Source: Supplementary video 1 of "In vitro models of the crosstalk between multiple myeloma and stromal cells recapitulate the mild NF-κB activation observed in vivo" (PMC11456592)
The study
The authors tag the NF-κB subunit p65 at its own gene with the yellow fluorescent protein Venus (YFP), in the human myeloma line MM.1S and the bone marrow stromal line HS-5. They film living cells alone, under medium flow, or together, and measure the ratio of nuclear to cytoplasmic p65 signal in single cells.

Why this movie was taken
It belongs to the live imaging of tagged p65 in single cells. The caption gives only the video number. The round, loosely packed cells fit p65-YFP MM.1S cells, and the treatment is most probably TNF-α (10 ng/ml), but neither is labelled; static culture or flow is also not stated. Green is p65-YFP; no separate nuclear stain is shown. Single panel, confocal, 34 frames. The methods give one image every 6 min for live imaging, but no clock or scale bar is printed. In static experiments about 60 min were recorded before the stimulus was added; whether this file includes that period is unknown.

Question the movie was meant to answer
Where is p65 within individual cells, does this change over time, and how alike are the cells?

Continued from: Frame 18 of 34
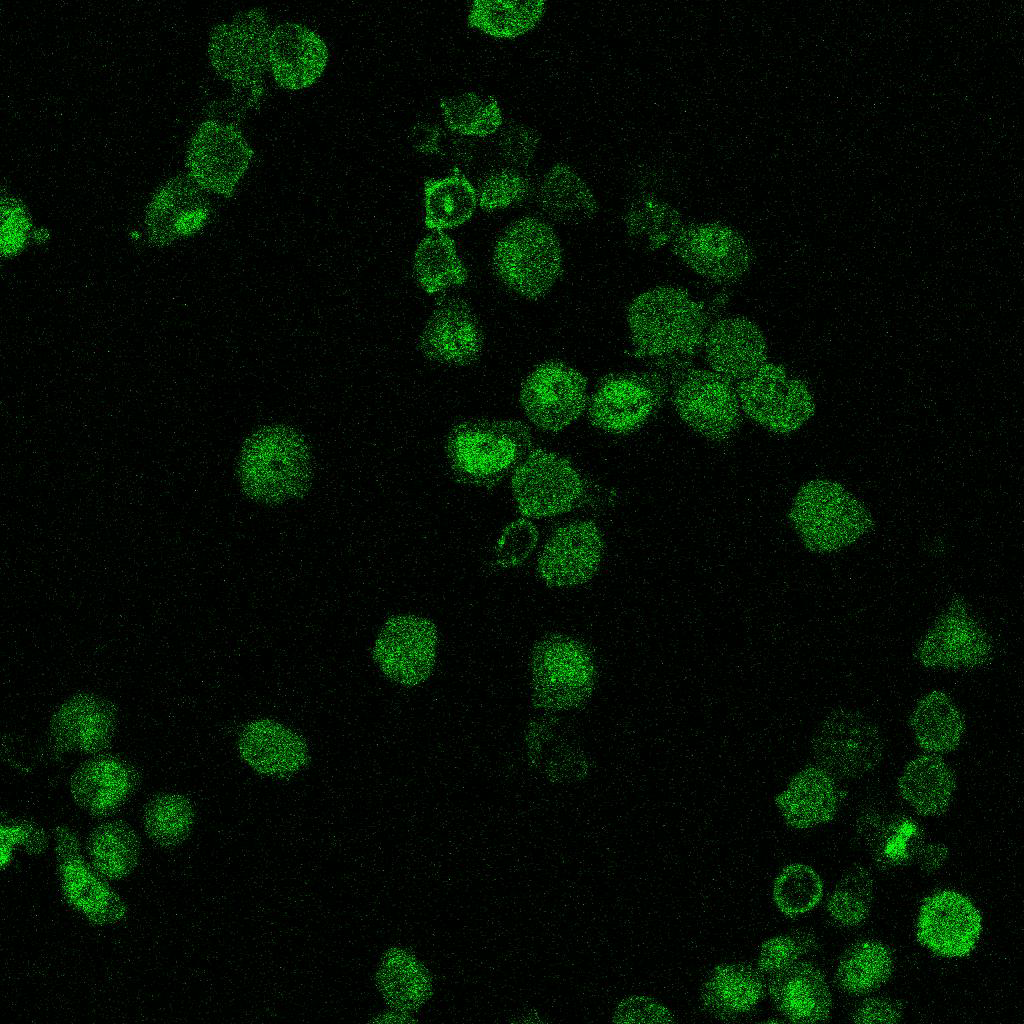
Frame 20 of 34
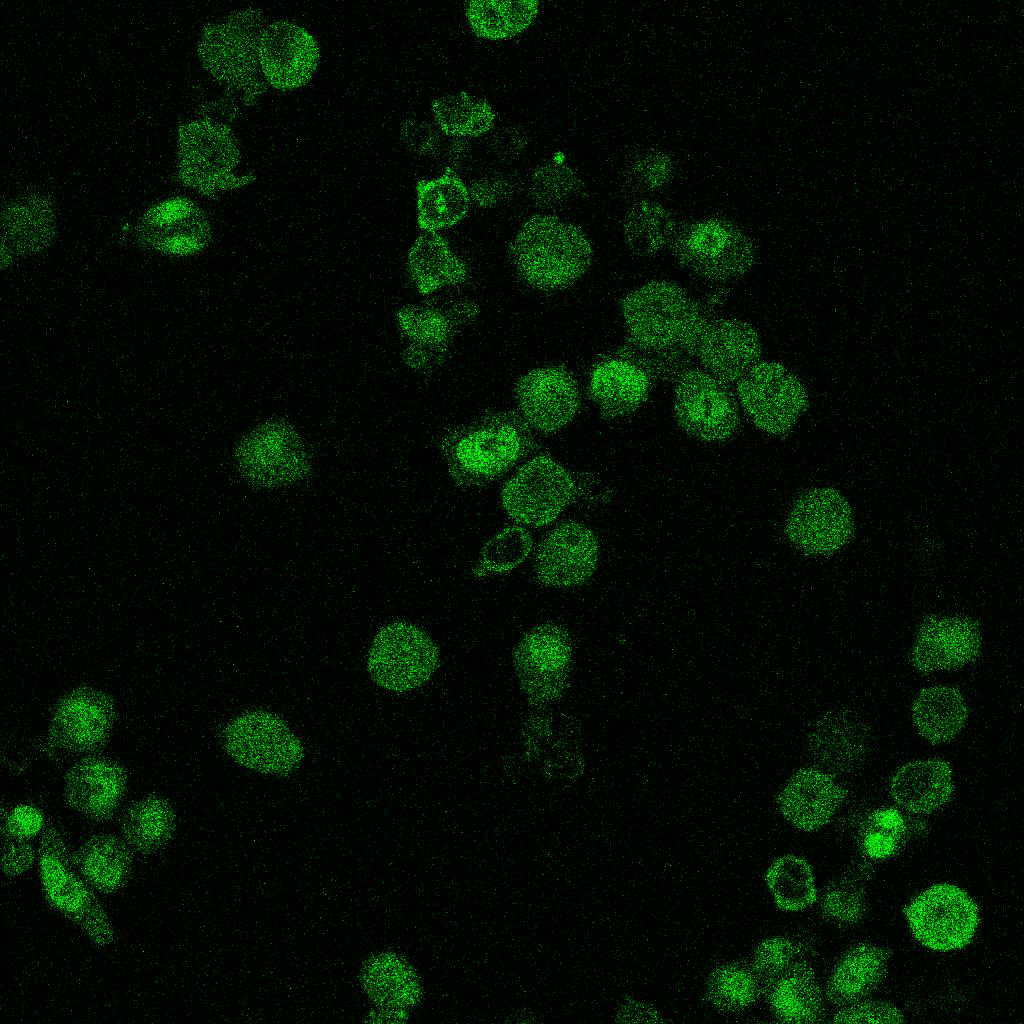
Nuclear p65 is still retained across most of the population about 96 min (nominal) after the synchronous entry, with no collective return to the cytoplasm. The left cell of the central trio keeps a strongly loaded nucleus around its probable nucleolus, and a cell at the upper right now shows a brighter, sharper nucleus within dim cytoplasm. The upper trio cell looks more even, but a shifted slice could explain that.

A different course appears in one cell just above the intense bar. Its interior had been drifting below its rim since about frame 14, and over the last two intervals the rim becomes plain. Because the section keeps its width and the change is gradual, IκBα-driven export in this single cell is more likely than a new slice through it, though a turning cell is not excluded.

The bar itself has become a broader, two-lobed body with a dark spot, which weakens my condensation reading: a deformed, p65-loaded nucleus is now at least as likely. The upper-left nucleus likewise reappears as two bright lobes, so it had not lost its p65. Above the trio, one responder abruptly becomes lobed, perhaps blebbing. The clearest ring cells still exclude p65.

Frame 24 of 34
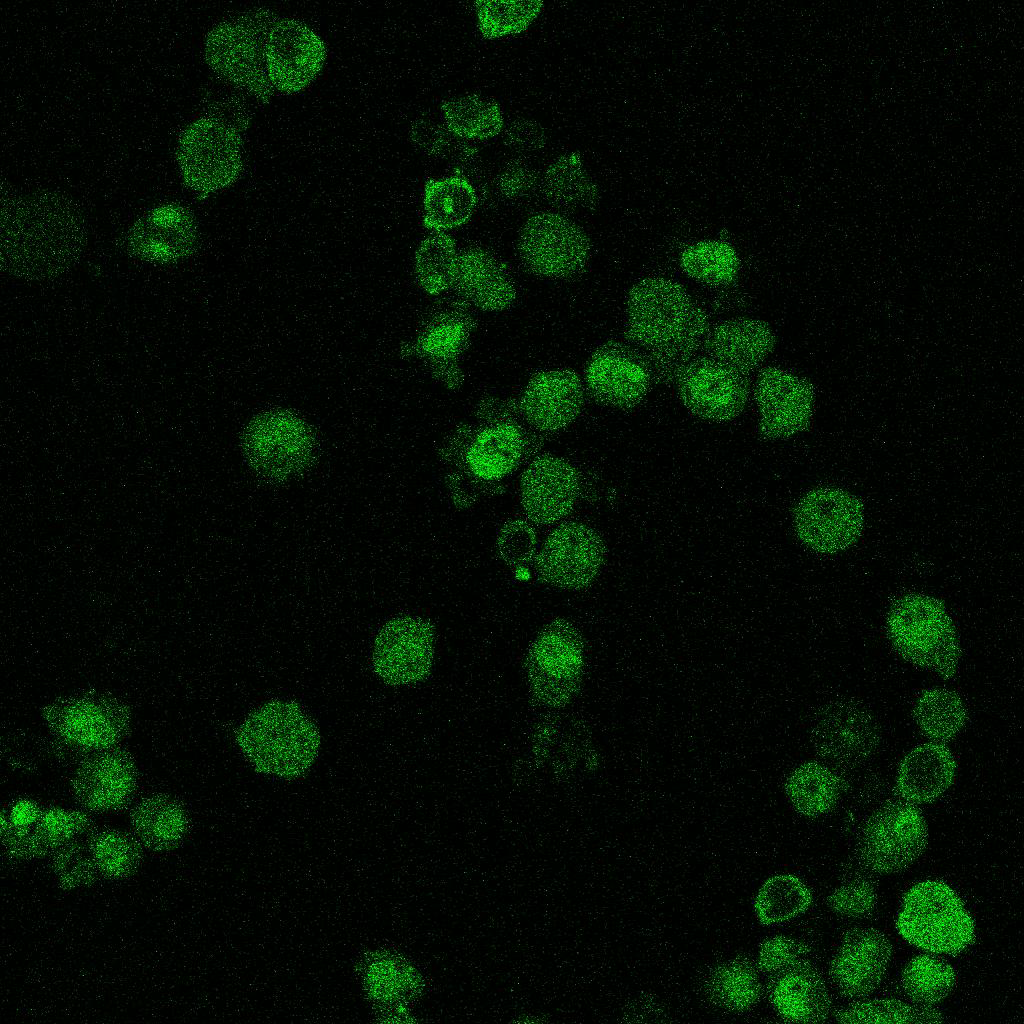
P65 is still held in most myeloma nuclei about 120 min (nominal) after the synchronous entry. The central trio again shows nuclei brighter than their cytoplasm; one evened out and then regained its contrast, which fits a shifting slice better than export and re-import. The cell above the former intense bar now has an interior only about half as bright as its rim, at unchanged width, strengthening the case for p65 export in a minority, probably through recovering IκBα.

Several p65-loaded cells are remodelling. In the upper-right cell, the cytoplasm breaks into dim lobes and largely leaves the slice, while the left trio cell becomes lobed around its bright nucleus. At the lower left, the elongated cell shortens into lobes. Blebbing could be early apoptosis or cortical contraction. The bar cell first sheds dim lobes around its dense body, then shows a smooth oval with a modestly brighter nucleus. Blebs may have retracted or the slice may have moved, so its fate is still open.

The clearest ring cells still exclude p65; the central one has rounded, leaving a bright fragment beside it.

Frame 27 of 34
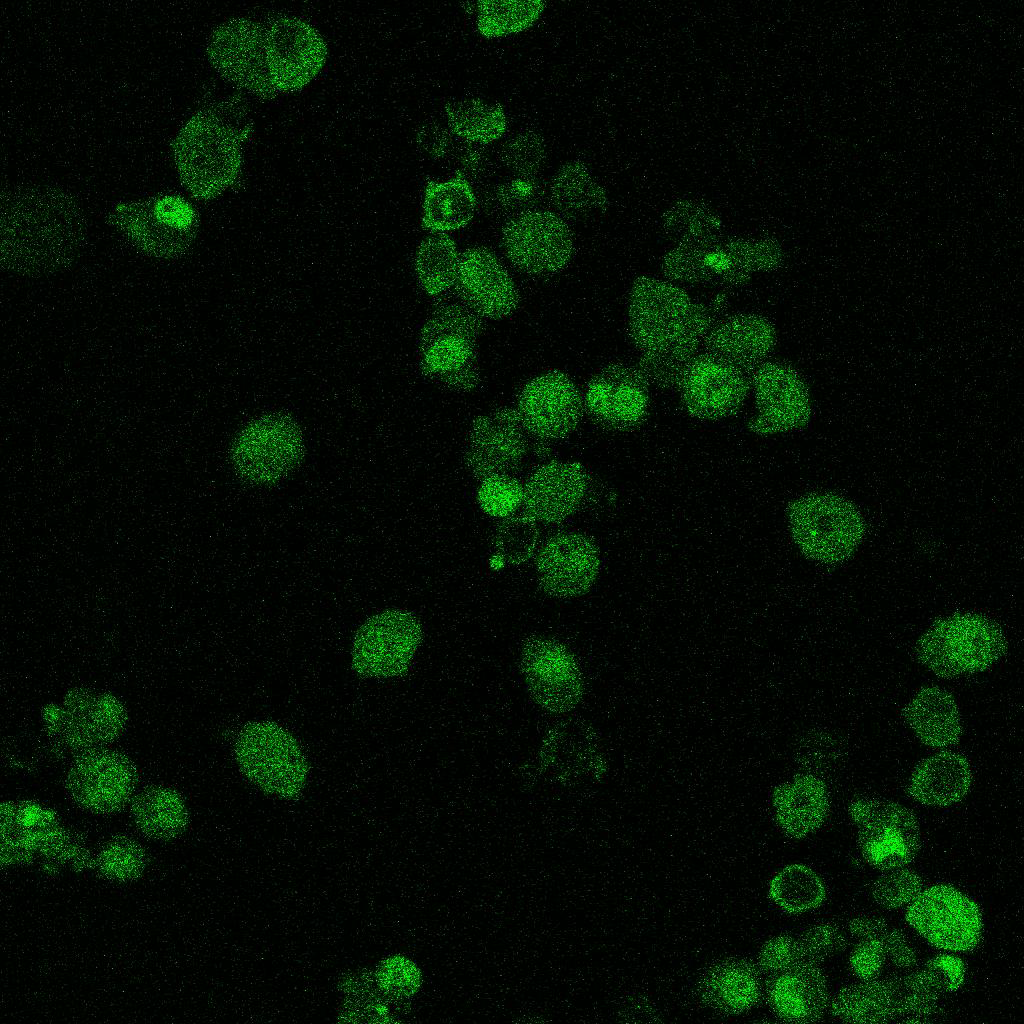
Nuclear p65 is still retained in most intact myeloma cells about 138 min (nominal) after the synchronous entry, but a growing minority is breaking up. The upper-right cell splits into dim lobes around a small, intense body. In the left trio cell, the bright nucleus elongates toward one side, then appears as a compact ball without its former dark spot, beside dim cytoplasmic lobes. Apoptosis, with caspase-driven blebbing and nuclear condensation, is now the likeliest reading; TNF-α, light stress or poor health could contribute, and no death marker is shown.

The bar cell again shows a dense, lobed body in dim cytoplasm, which favours condensation, although a turning, deformed nucleus remains possible. The upper-left cell's bright body vanishes and returns as a compact body, probably partly through movement across the slice.

The cell above the bar cell keeps its rim around a dimmer interior, after looking slightly more even for one frame. Export therefore remains the best reading for this one intact cell, while its neighbours hold their p65. The clearest ring cells still exclude p65.

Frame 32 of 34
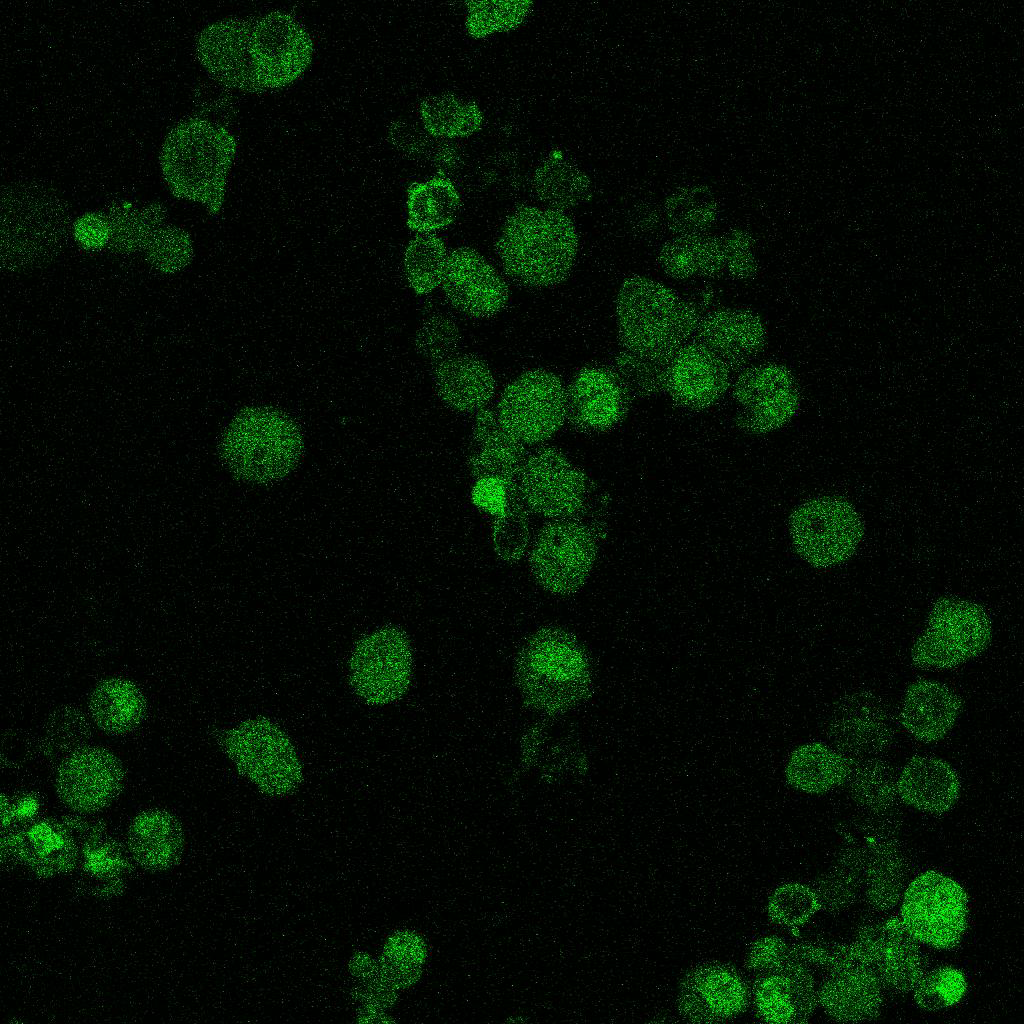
The myeloma population now has two courses: most intact cells still keep p65 in the nucleus about 168 min (nominal) after the synchronous entry, while several strongly loaded cells are fragmenting. In the middle of the field, nuclei stay brighter than their cytoplasm around probable nucleoli, and many other cells remain near equality, so there is still no collective export. Whether renewed IKK activity or slow p65 release sustains this cannot be told.

The left trio cell's dense ball shrinks and brightens beside its dim lobes, as expected of nuclear condensation. The upper-left cell's bright sphere becomes two bodies, then one small ball beside dim lobes, probably apoptotic fragments. The bar cell loses its dense body and ends as faint lobes, which makes death much likelier than a turning nucleus. Signal leaving these cells' nuclei is therefore not evidence of IκBα-driven export.

The clearest ring cells still exclude p65; the lower-right one is becoming irregular, so ill health remains a plausible cause.

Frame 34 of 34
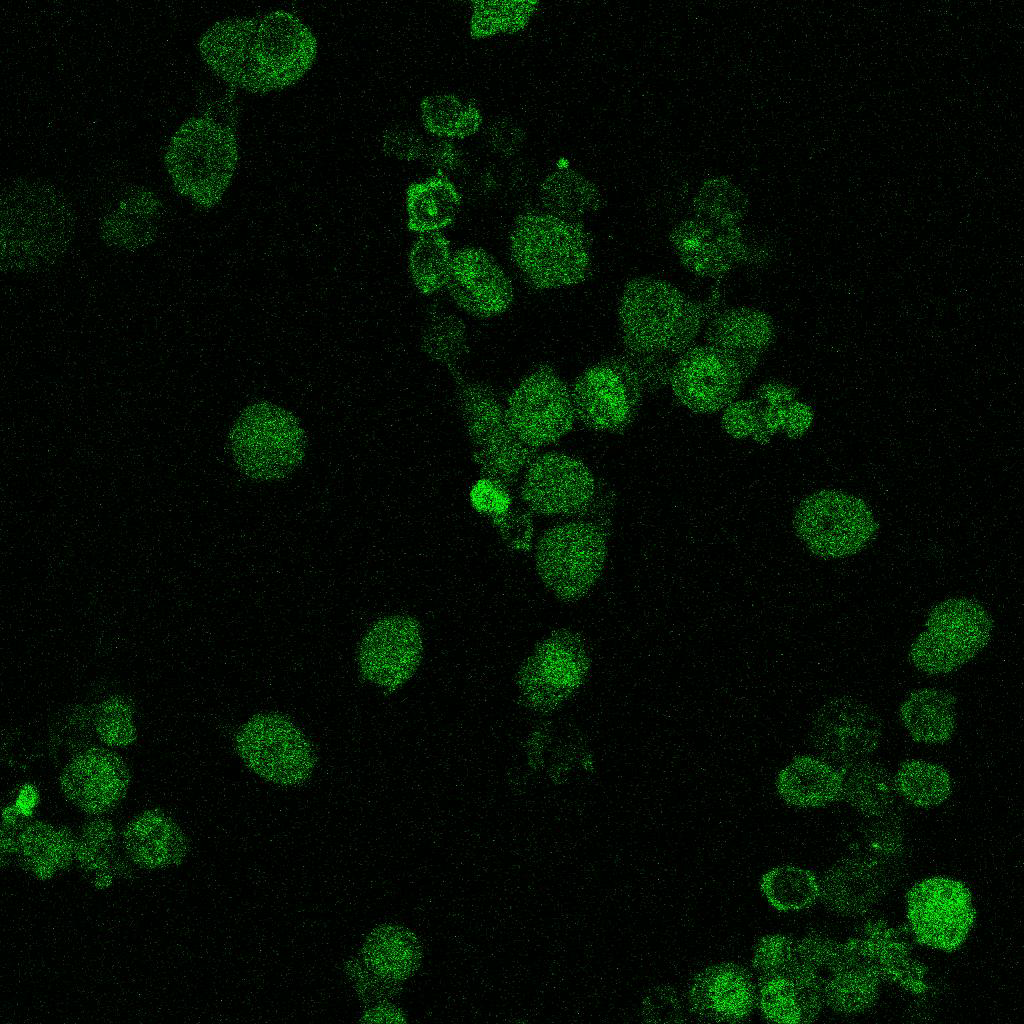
Sustained nuclear p65 remains the majority state in intact cells about 180 min (nominal) after the synchronous entry, while blebbing claims another responder. The cell at the right end of the central cluster is the once tailed, angular cell that was slowest to import p65. It held a moderately bright nucleus in a notched body, then became angular, and now is a group of lobes with no distinct nucleus. This change, within two intervals, is probably apoptotic blebbing; the loss of nuclear contrast reflects breakdown, not IκBα-driven export. Its neighbours still concentrate p65 around probable nucleoli.

The upper-left cell's dense ball is gone, either drifting away or leaving the slice, while the left trio cell's compact ball persists. Of the ring-like cells, the central one collapses into irregular fragments, supporting ill health as its reason for excluding p65. The lower-right one is a smooth oval again, so its irregularity did not progress. The cell above the former bar cell looks more even, but in a narrower section, so renewed import cannot be claimed.

Across the film, cells share a nearly synchronous entry but differ in depth and fate, and no collective export appears. Persistent IKK activity is a plausible, unmeasured explanation.

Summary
In resting cells, IκB proteins hold most p65 in the cytoplasm. When IKK triggers IκBα loss, p65 enters the nucleus; newly made IκBα can later pull it out. This is known from other work, and only p65 is visible here.

For about the first 12 min (frames 1–3, nominal timing), most of the round cells, probably MM.1S, kept p65 in a cytoplasmic ring. After a fluid disturbance before frame 3, probably stimulus addition, most nuclei filled by frame 4 (about 18 min). Laggards followed over the next 12 min or so (frame 6). Total signal did not rise noticeably, so existing p65 was redistributed.

Nuclear p65 then stayed high. Some cells concentrated it above the cytoplasm within about 12–30 min of entry (frames 6–9), strongly by 48 min (frame 12), while many stayed near equality. No collective export appeared by 180 min after entry (frame 34), although one intact cell slowly regained a cytoplasmic rim (frames 14–24). One cell ballooned and emptied early (frames 7–12), probably by membrane rupture. From about 96–120 min, several more responders blebbed or fragmented, probably by apoptosis. A few ring-like cells never imported p65.

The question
Partly answered. The change in location is clear: p65 is mostly cytoplasmic in frames 1–3, enters most nuclei by frame 4, and remains there in most intact cells through frames 6, 14, 24 and 34. The cells are alike in when entry begins, but differ in lag, in depth (nuclei near equality beside strongly loaded ones, frames 12–14), and in fate (frames 7–34). A few do not respond.

Exact nuclear-to-cytoplasmic ratios remain uncertain, and single-cell export is likely only in the one cell above: there is no nuclear marker, and cells turn and drift through one optical slice. Minutes are nominal; the companion stromal-cell movie repeats frames and jumps as p65 enters nuclei, so frame number may not give true time. The movie alone cannot show that TNF-α caused the entry, because the stimulus is unlabelled and no untreated control is shown.

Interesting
1. Nuclear p65 persists for 180 min without collective export. Continued IKK activity, weak IκBα recovery or slow p65 release could explain this. In four other myeloma lines, TNF-induced RelA DNA binding was attenuated by 8 h (PMC5346295), so export may simply come after the film ends. I am fairly sure of the persistence, not of its cause. Test: film for longer, measure IκBα and phospho-IKK over time, then wash out TNF-α or add an IKK inhibitor.

2. Several cells that fragment had strongly loaded nuclei beforehand, but the slow importer that blebs at the end was only moderately loaded, and the cell that emptied early was near equality. High p65 might mark stress or lethal signalling, but early nuclear condensation could itself brighten the nucleus. The blebbing is clear; the link to p65 is weak. Test: track a nuclear dye, a caspase-3/7 reporter and a membrane-integrity dye in every cell, with unstimulated, illuminated controls and caspase or IKK inhibitors.

3. A few small ring-like cells exclude p65 throughout; the central one collapses by frame 34, and a bright angular one with a compact body in its dark interior hardly changes from frame 4 on, as a dead cell would. Poor health is moderately likely; missing TNF receptor or failed nuclear import is possible. Test: stain for viability and TNFR1 before stimulation, and challenge with a receptor-independent NF-κB activator.

